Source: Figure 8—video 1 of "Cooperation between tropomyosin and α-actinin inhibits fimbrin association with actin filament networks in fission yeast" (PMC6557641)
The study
The authors ask how different actin-binding proteins end up on different actin networks in fission yeast. They use live cells and purified proteins to test how fimbrin Fim1 (mainly on endocytic actin patches), tropomyosin Cdc8 and α-actinin Ain1 (both on the cytokinetic contractile ring) affect each other's binding to actin filaments.

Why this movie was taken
It is a cell-free, four-colour TIRF microscopy assay of purified proteins in a flow chamber. Actin (1.5 µM, chicken skeletal muscle, 15% Alexa 488-labelled) assembles in the presence of the other proteins. Columns, left to right: actin (green), 2.5 µM Cdc8 (TMR, magenta), 50 nM Fim1 (Alexa 405, red), Ain1 (Cy5, cyan). Top row: no Ain1 (last panel empty). Bottom row: 500 nM Ain1 added. Signal along a filament or bundle reports bound labelled protein. The printed clock is in seconds, 0 to 675; the methods give 5 s intervals. Scale bars 5 µm; the two rows are at different magnifications.

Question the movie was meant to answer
Where do Cdc8 and Fim1 associate with actin filaments and bundles over time, and does this differ with and without Ain1?

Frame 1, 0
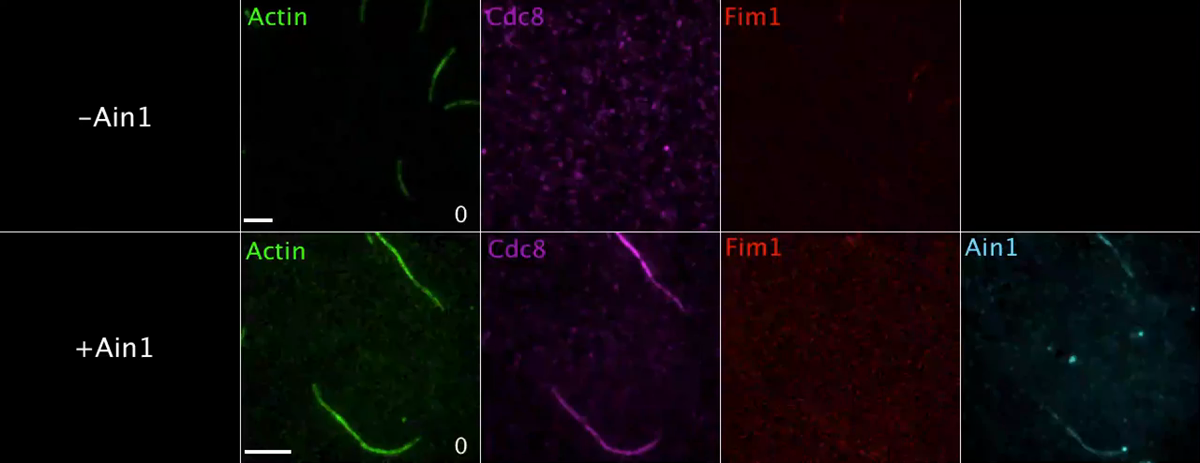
Purified actin is polymerizing into filaments while three fission yeast proteins bind their sides. Tropomyosin Cdc8 is a coiled coil that, from other work, polymerizes end to end along the filament and so loads cooperatively (PMC5404920). Fimbrin Fim1 and α-actinin Ain1 both crosslink filaments into bundles, Fim1 with two actin-binding domains in one molecule and Ain1 as a dimer. In cells Fim1 dominates endocytic patches, whereas Cdc8 and Ain1 share the contractile ring. The assay asks whether competition and cooperation on actin alone can produce such sorting, and whether Ain1 shifts the balance between Cdc8 and Fim1.

Assembly is already under way at clock 0, with separate, gently curved filaments in both chambers. Without Ain1, Fim1 faintly marks at least one filament, while Cdc8 forms only scattered puncta that do not trace the actin, probably protein on or near the glass. With Ain1, Cdc8 coats the filaments almost continuously and Ain1 decorates them weakly, while any Fim1 is barely above the noise. That fits Ain1 helping Cdc8 to hold actin against Fim1, but these filaments are longer even after allowing for magnification, so Cdc8 may simply have had more time or lattice to load. Their middles are about twice as bright in actin as their ends, so they are probably already pairs or thin bundles with single-filament tips.

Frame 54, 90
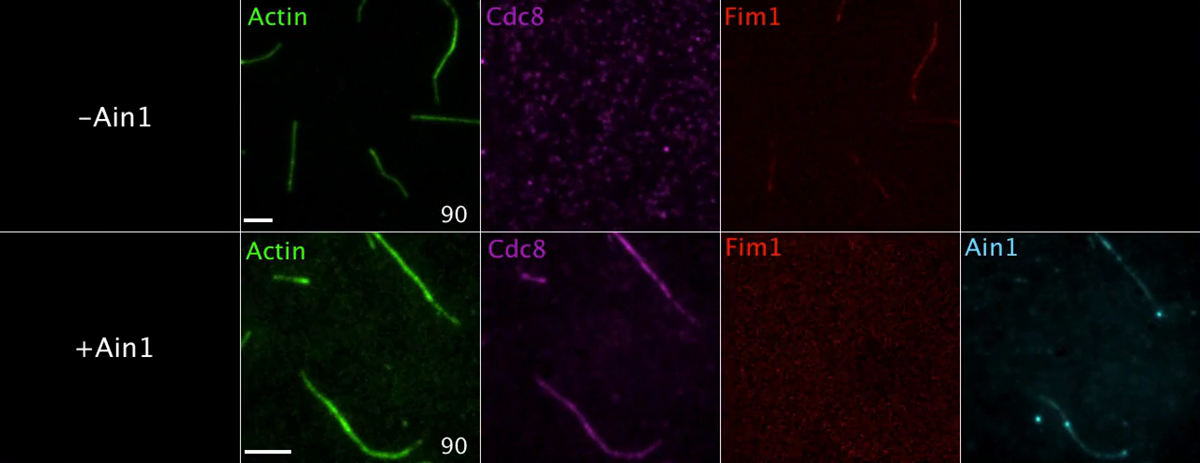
Both actin populations keep polymerizing, but their side-binding proteins remain sorted differently. Without Ain1, the lower filament lengthens from about 6 to 10 µm, roughly the rate expected for barbed-end growth at 1.5 µM actin, and more filaments appear in the imaging layer. Fim1 now traces several of them, most strongly the brightest one, which may be a filament pair that Fim1 crosslinks. Cdc8 still forms puncta unrelated to the actin. Fim1 blocking its spread is possible, but in earlier work Cdc8 at this concentration first coated single filaments even with 250 nM Fim1 and was stripped off where they bundled (PMC5404920), so bare thin filaments with 50 nM Fim1 are not simply expected.

With Ain1, two visible ends lengthen by only about 1.5–2.5 µm. Cdc8 remains along the filaments, somewhat dimmer (bleaching or partial loss), Ain1 stays weak, and Fim1 repeatedly leaves a very faint trace on the thicker middle of the lower filament, so it is sparse rather than excluded. A new segment 3–4 µm long, first visible at clock 80, already carries Cdc8. It appeared too quickly to have grown in place, so it probably landed from solution with an unknown age. Because 10–12 µm filaments lack Cdc8 without Ain1, filament length alone no longer explains the difference; loading time still might.

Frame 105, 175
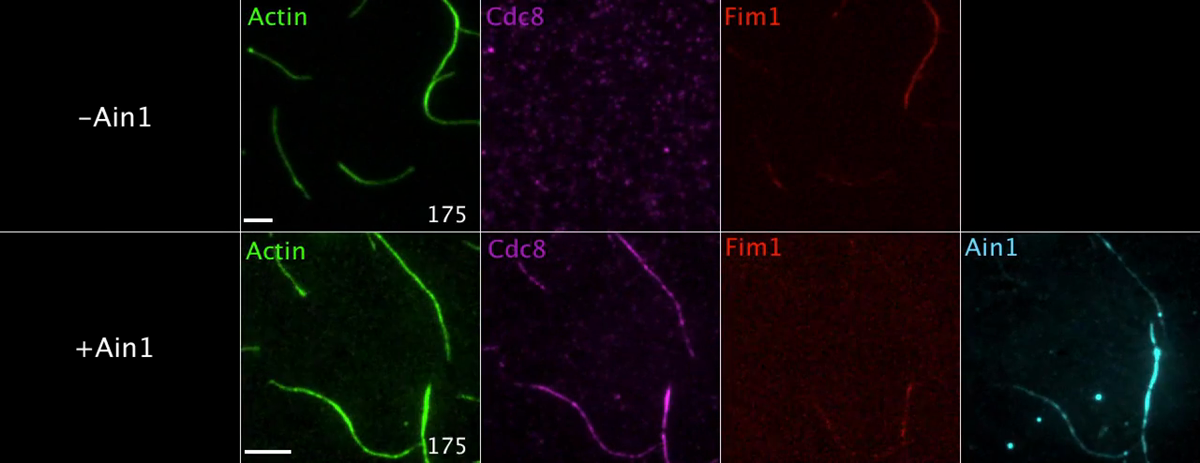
With Ain1, a crosslinked bundle has entered the imaged layer, and Ain1 is far brighter on it than on neighbouring thinner filaments, as expected for a dimer that needs two filaments to crosslink. It arrived by clock 160, too quickly to have assembled there. Cdc8 is also strong on it, while Fim1 leaves only faint traces there and on the long filament, so Fim1 is sparse rather than absent. At 175 Ain1 already marks a bundle reaching several micrometres beyond its actin tip, up to the long upper filament, probably because the bundle swung into view between sequential exposures.

The upper filament's free end has extended about 3.5 µm, close to the expected growth rate, and Cdc8 reaches the new end. Loading within tens of seconds weakens my loading-time alternative.

Without Ain1, filaments keep elongating, and two now meet and partly run together. Fim1 strengthens on the brighter actin stretch but stays weak on thin filaments and spares the dim tail, suggesting zippering into a bundle. Cdc8 still visibly follows neither, so bundling alone does not recruit it.

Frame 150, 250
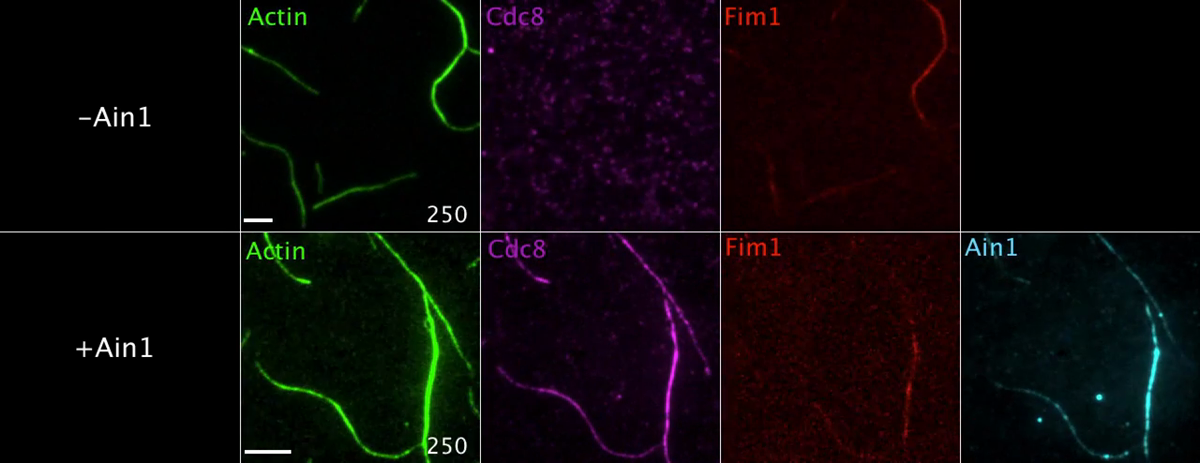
With Ain1, the crosslinked bundle has settled into a stable contact with the long upper filament. It gained roughly 8–11 µm of visible length within 5 s, between clocks 175 and 180, far too fast for growth, so a preformed segment must have swung or sunk into the imaged layer. Actin and Ain1 profiles now coincide, which supports the view that their mismatch was movement between exposures. Ain1 stays brightest on the thick stretch and weak where the bundle frays into thin strands, as expected for a crosslinker needing paired filaments. Cdc8 coats all of it. Fim1 is also clearest on the thick stretch and barely detectable on thinner filaments, so it still prefers bundles and shares this one with Cdc8 and Ain1; whether they limit its amount cannot be read from two uncalibrated rows. On the lower filament, Cdc8 follows the lengthening free end.

Without Ain1, the lower filament gains 4–5 µm, near the expected rate, and carries weak Fim1. Fim1 extends slightly farther along the bright, probably bundled filament beside it but spares that filament's dim tail, while Cdc8 remains punctate. Fim1 bundles therefore show no visible Cdc8 coat, whereas the Ain1 bundle retains one.

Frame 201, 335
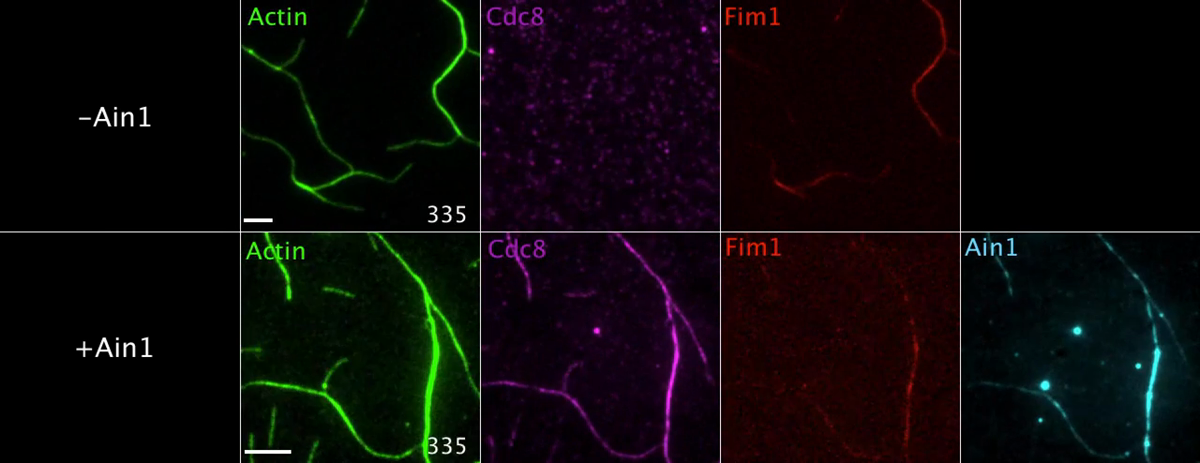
Without Ain1, thermal motion brings growing filaments into contact and Fim1 zippers them into a connected network. A filament drops into view at clock 250 and stands on the lower one by 260; by 265 the lower filament's own end meets a third filament's side, and this contact then brightens in actin over a lengthening stretch. Fim1 brightens most there, while the single-filament tail leaving it stays nearly unlabelled. This strengthens the reading that Fim1 is held where it can bridge two filaments. At about clock 315 a long filament overlaps the free end of the standing one; actin brightens at the overlap, Fim1 begins to mark it by about 330, and the standing filament's foot has slid about 3 µm along its partner. Another filament has come to lie against the large bundle. Cdc8 stays punctate throughout.

With Ain1, the thick bundle keeps its Cdc8, Ain1 and faint Fim1. A short filament appears on the long thin one at clock 290, too fast for growth, so it probably landed. It is not an Arp2/3 branch, since no Arp2/3 is listed. An Ain1-rich spot arrives in the same frame and settles at its base, so it may tether it, though similar spots lie off actin and suggest aggregates. Cdc8 marks this filament and another newly landed segment, with no comparable Fim1 signal.

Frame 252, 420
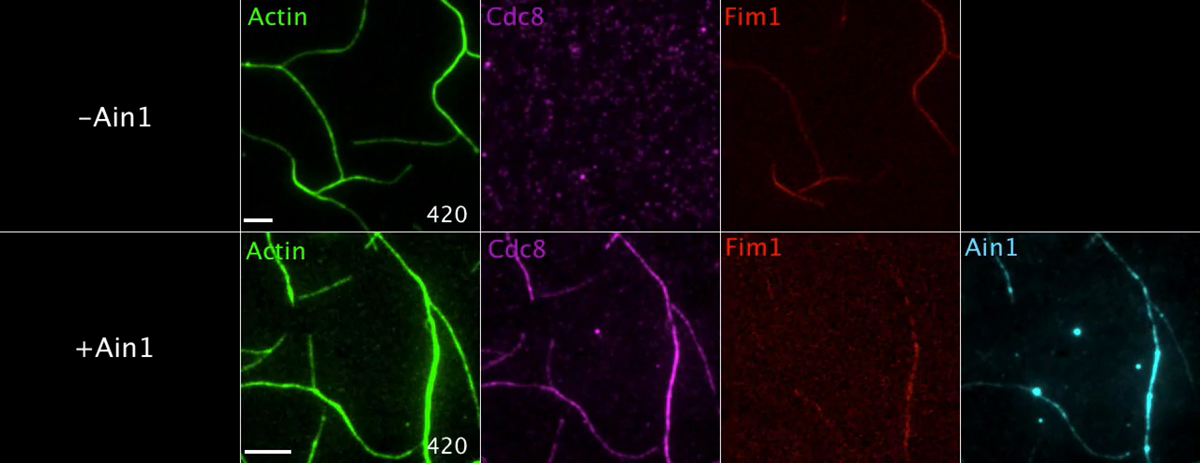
Without Ain1, Fim1 recruits more actin into its network. Two filament tails cross below the brightest stretch at about clock 345 and run as one by clock 375. Fim1 then extends onto this previously spared tail, further support for zippering. Fim1 also spreads from the short overlap on the long filament, reaching most of it down to the junction between clocks 375 and 390. The actin there has roughly doubled since about 300, while the thinnest filaments keep their brightness, so a partner has probably grown or zippered along it and Fim1 has filled the new pair. Meanwhile Fim1 fades from the remaining thin filaments, perhaps because a limited pool is drawn to bundles. By clock 420 its side branch has met another filament; joining explains that sudden length, because growth could not. Cdc8 still visibly traces none of these.

With Ain1, a mobile filament pivots while lengthening from about 3.3 to 6.5 µm, near the expected rate. Cdc8 marks the enlarged filament without clear Fim1 or Ain1, so local bundling seems unnecessary for Cdc8 loading. The Ain1 spot at the landed filament's base shifts with it while off-actin spots stay put, strengthening the tether idea. The thick bundle's protein pattern is unchanged.

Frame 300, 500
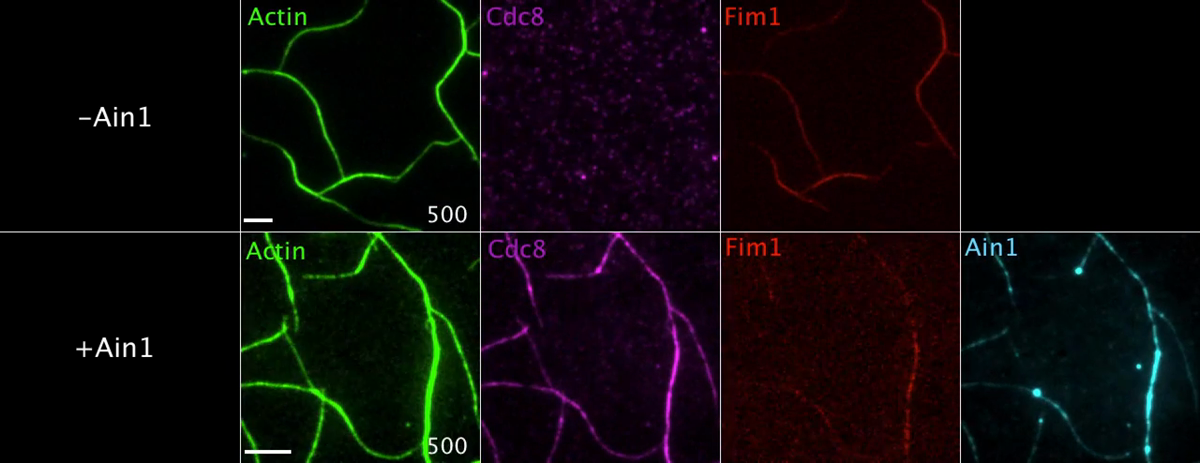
Both networks now gain connections by pairing filaments. Without Ain1, the long side branch swings down between clocks 445 and 450 and by 455 lies along the free tail of the bright Fim1 stretch. Its length exceeds the gap, so its end probably overlaps that stretch, where actin and Fim1 both strengthen. Tail and branch run as two parallel lines, then close into one by clock 485, with Fim1 just reaching this pair. Fim1 also spreads along the upper branch that had met another filament. Cdc8 still visibly traces none of these.

With Ain1, two neighbouring Cdc8-coated filaments merge by clock 445, and Ain1 then appears along the pair with no clear Fim1. The upper filament also gains about a fifth in actin and more Ain1, while its Cdc8 does not fall. The mobile filament first touches a strand hanging from the upper filament's top at about clock 455–470, swings free again at 475–480, and pairs with it by 495, the paired stretch gaining Ain1 and some Cdc8. Cdc8 therefore persists as Ain1 crosslinks, whereas Fim1 pairs remain visibly bare of it.

An off-actin Ain1 spot that also shows Cdc8 signal drifts from clock 465 and lodges at this new junction by about 495, just as the filaments pair. It is perhaps a sticky aggregate that helped hold them together, though coincidence is possible.

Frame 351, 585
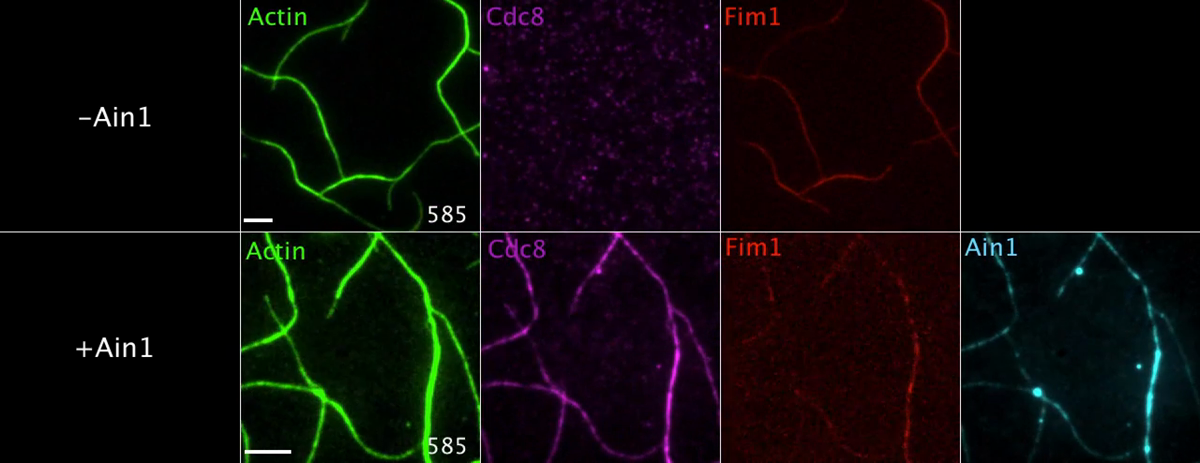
With Ain1, the mobile Cdc8-coated filament is being covered by a growing partner as the two are crosslinked. The bright paired stretch lengthens from about 4 to 8 µm while the dim tail shortens from about 6 to 2 µm, and the free tip hardly moves, the whole structure staying near 10 µm. The tail swings into line by clock 555, as expected when crosslinks stiffen and align two filaments. The steady advance, about 42 nm/s, matches barbed-end elongation at 1.5 µM actin, so the hanging strand is probably growing along the tail as Ain1 captures it, and the non-growing tip may be the tail's pointed end. Ain1 and Cdc8 both occupy the extended pair, with weak Fim1. The aggregate stays behind as pairing passes it, so it does not drive the zippering. By clock 515, the neighbouring Ain1 pair has also joined the adjacent filament.

Without Ain1, dim tails emerge from the network, including one from the Fim1 bundle at about clock 540 that lengthens to roughly 5 µm. They lack clear Fim1, consistent with unpaired filaments, but Cdc8 does not visibly claim them either. Cdc8's absence is therefore not explained by visible Fim1 alone, and earlier work saw Cdc8 coat single filaments even with more Fim1 present (PMC5404920). Sparse Fim1, poor initiation of loading or weak Cdc8 detection in this field may contribute.

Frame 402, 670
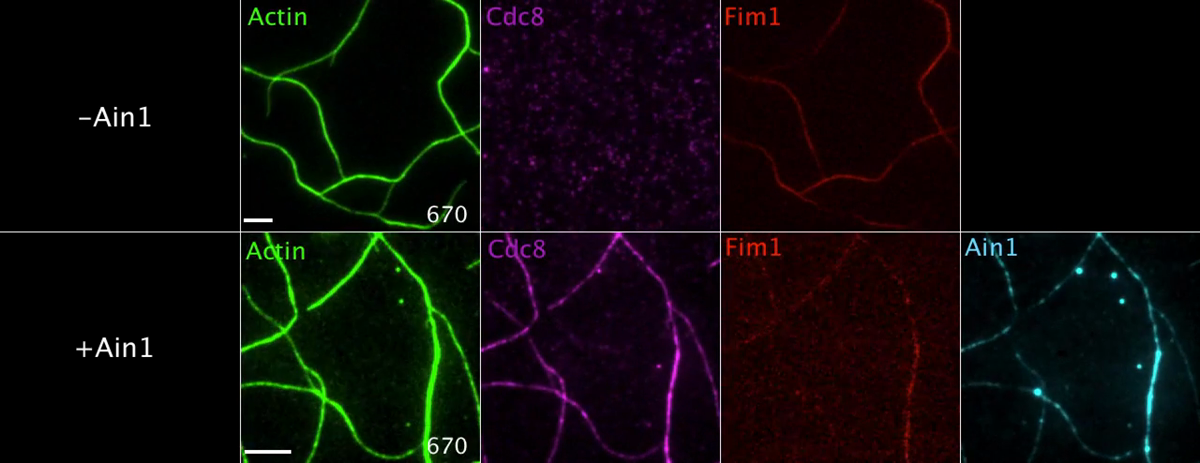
With Ain1, the mobile filament is now paired to its tip. The bright front keeps advancing at about 40 nm/s until it reaches the tip at about clock 640, and the pair stays straight and evenly bright, as expected when Ain1 stiffens two crosslinked filaments. The tip itself moves less than 1 µm, as it did before the front arrived, so its standstill is not caused by pairing; it is more likely a pointed end with a partner's barbed end growing over it. That partner does not visibly continue past the tip; it may have slowed or left the imaged layer. Cdc8 and Ain1 occupy the whole pair, with faint but repeated Fim1. New off-filament spots contain actin and Ain1, supporting the aggregate reading.

Without Ain1, the tail from the Fim1 bundle lengthens from about 5 to 9 µm by clock 640, so actin is still polymerizing there, then meets the lower filament by about 655. Beyond this contact a brighter stretch has moved up from the field's edge already carrying Fim1, so it is probably a preformed bundle, and by 665–670 Fim1 runs along the lower filament toward it. Cdc8 shows at most a slight average excess along actin, which could be sparse binding or channel bleed-through. The contrast stays intact: Fim1 networks lack a visible Cdc8 coat, while Ain1 networks keep one and carry weaker Fim1 that is strongest on their thickest bundles.

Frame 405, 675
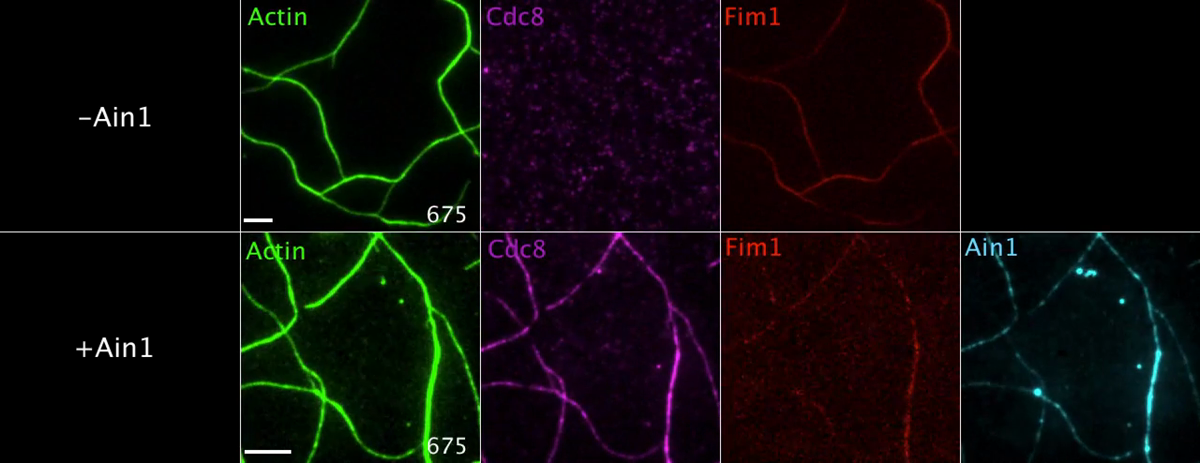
Both networks keep their sorting as thermal motion moves what is not yet crosslinked. Without Ain1, the unpaired tail near the left end of the network swings within 5 s to point along the neighbouring filament, still 2–3 µm from it, after swaying back and forth over the preceding frames. That is far too fast for growth, and such swings are how a tail could meet a partner for Fim1 to zipper, but no contact is made and no clear Fim1 marks it. Along the lower filament Fim1 is continuous through the new contact, while Cdc8 remains punctate.

With Ain1, Cdc8 still coats filaments and bundles. Fim1 stays weak, visible on the thick bundle, on the paired filament and on the thicker stretch of the lower filament beside the Ain1-rich crossing, where Ain1 and Cdc8 also sit; it has marked that stretch faintly before, so this is no new recruitment. An actin- and Ain1-containing spot jumps about 2–3 µm with a multi-lobed Ain1 profile, as expected for a loosely held aggregate moving during exposure.

Overall, Ain1 accompanies Cdc8 retention and weak Fim1 binding. Cooperative displacement of Fim1 is a plausible explanation, but these two fields do not prove the mechanism or show displacement directly.

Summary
Purified actin polymerizes while fission yeast proteins compete for, or share, its filament sides. Tropomyosin Cdc8 is known to load cooperatively, end to end, while fimbrin Fim1 and α-actinin Ain1 crosslink filaments into bundles. Without Ain1, separate filaments grow and Fim1 traces several by clock 90. From about 265, meeting filaments zipper into a network; Fim1 brightens where they pair and fades from single tails. Cdc8 stays punctate and visibly follows no filament through 675. With Ain1, Cdc8 already coats filaments at clock 0 and reaches newly grown ends by 175. A preformed bundle arrives by 160 and is fully in view by 180, rich in Ain1 and Cdc8, with weaker Fim1. Filaments pair by 445 and 495, and one is paired to its tip by about 640, gaining Ain1 while keeping Cdc8. Probably Ain1 and Cdc8 together limit Fim1, which would otherwise bundle actin and strip Cdc8, as it does in earlier work without Ain1 (PMC5404920); in cells this could help separate ring from patch proteins.

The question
Yes, the distribution differs. Without Ain1, Fim1 associates with filaments and most strongly with bundles, while Cdc8 visibly traces neither (175, 420, 675); at most it shows a slight average excess on actin. With Ain1, Cdc8 associates with thin filaments and bundles throughout, and Fim1 is barely detectable at first, then weak on pairs and clearest on the thick bundle (0, 180, 585, 675). The movie answers where the proteins sit clearly for these two fields, but answers why only partly. The sorting exists from the first frame, so displacement of Fim1 is never seen directly. There is one field per condition, magnifications differ, intensities are not calibrated between rows, so Fim1 amounts cannot be compared across them, and no chamber lacks Fim1.

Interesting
1. Dim tails without Ain1 lack both clear Fim1 and a Cdc8 coat (540–640), and thin filaments that carried weak Fim1 early lose it as bundles form. Earlier work saw Cdc8 coat single filaments at this concentration even with 250 nM Fim1 (PMC5404920), so these bare tails are unexpected. Sparse Fim1, poor Cdc8 initiation or weak Cdc8 detection could explain them. The absence of visible label is fairly certain; the cause is not. Omitting or titrating Fim1, with single-molecule imaging, would separate these.

2. Cdc8 marks thin filaments with little or no visible Ain1 in the Ain1 chamber (420). Local bundling may be unnecessary, with sparse Ain1 keeping Fim1 off. I am moderately sure of the pattern, but undetected Ain1 or thin bundles remain possible. Titrating Ain1 and testing an actin-binding mutant that cannot crosslink would help.

3. The paired stretch of one filament advances steadily at about 40 nm/s, from 4 to over 10 µm (500–640), while the filament's free tip barely moves before or after. This suggests a partner's barbed end growing along it toward its pointed end, so that Ain1 holds an antiparallel pair with Cdc8 in place. Confidence is moderate for growth along the filament and low for polarity, since a stalled barbed end would look the same. Marking polarity with a two-colour actin pulse would test it.

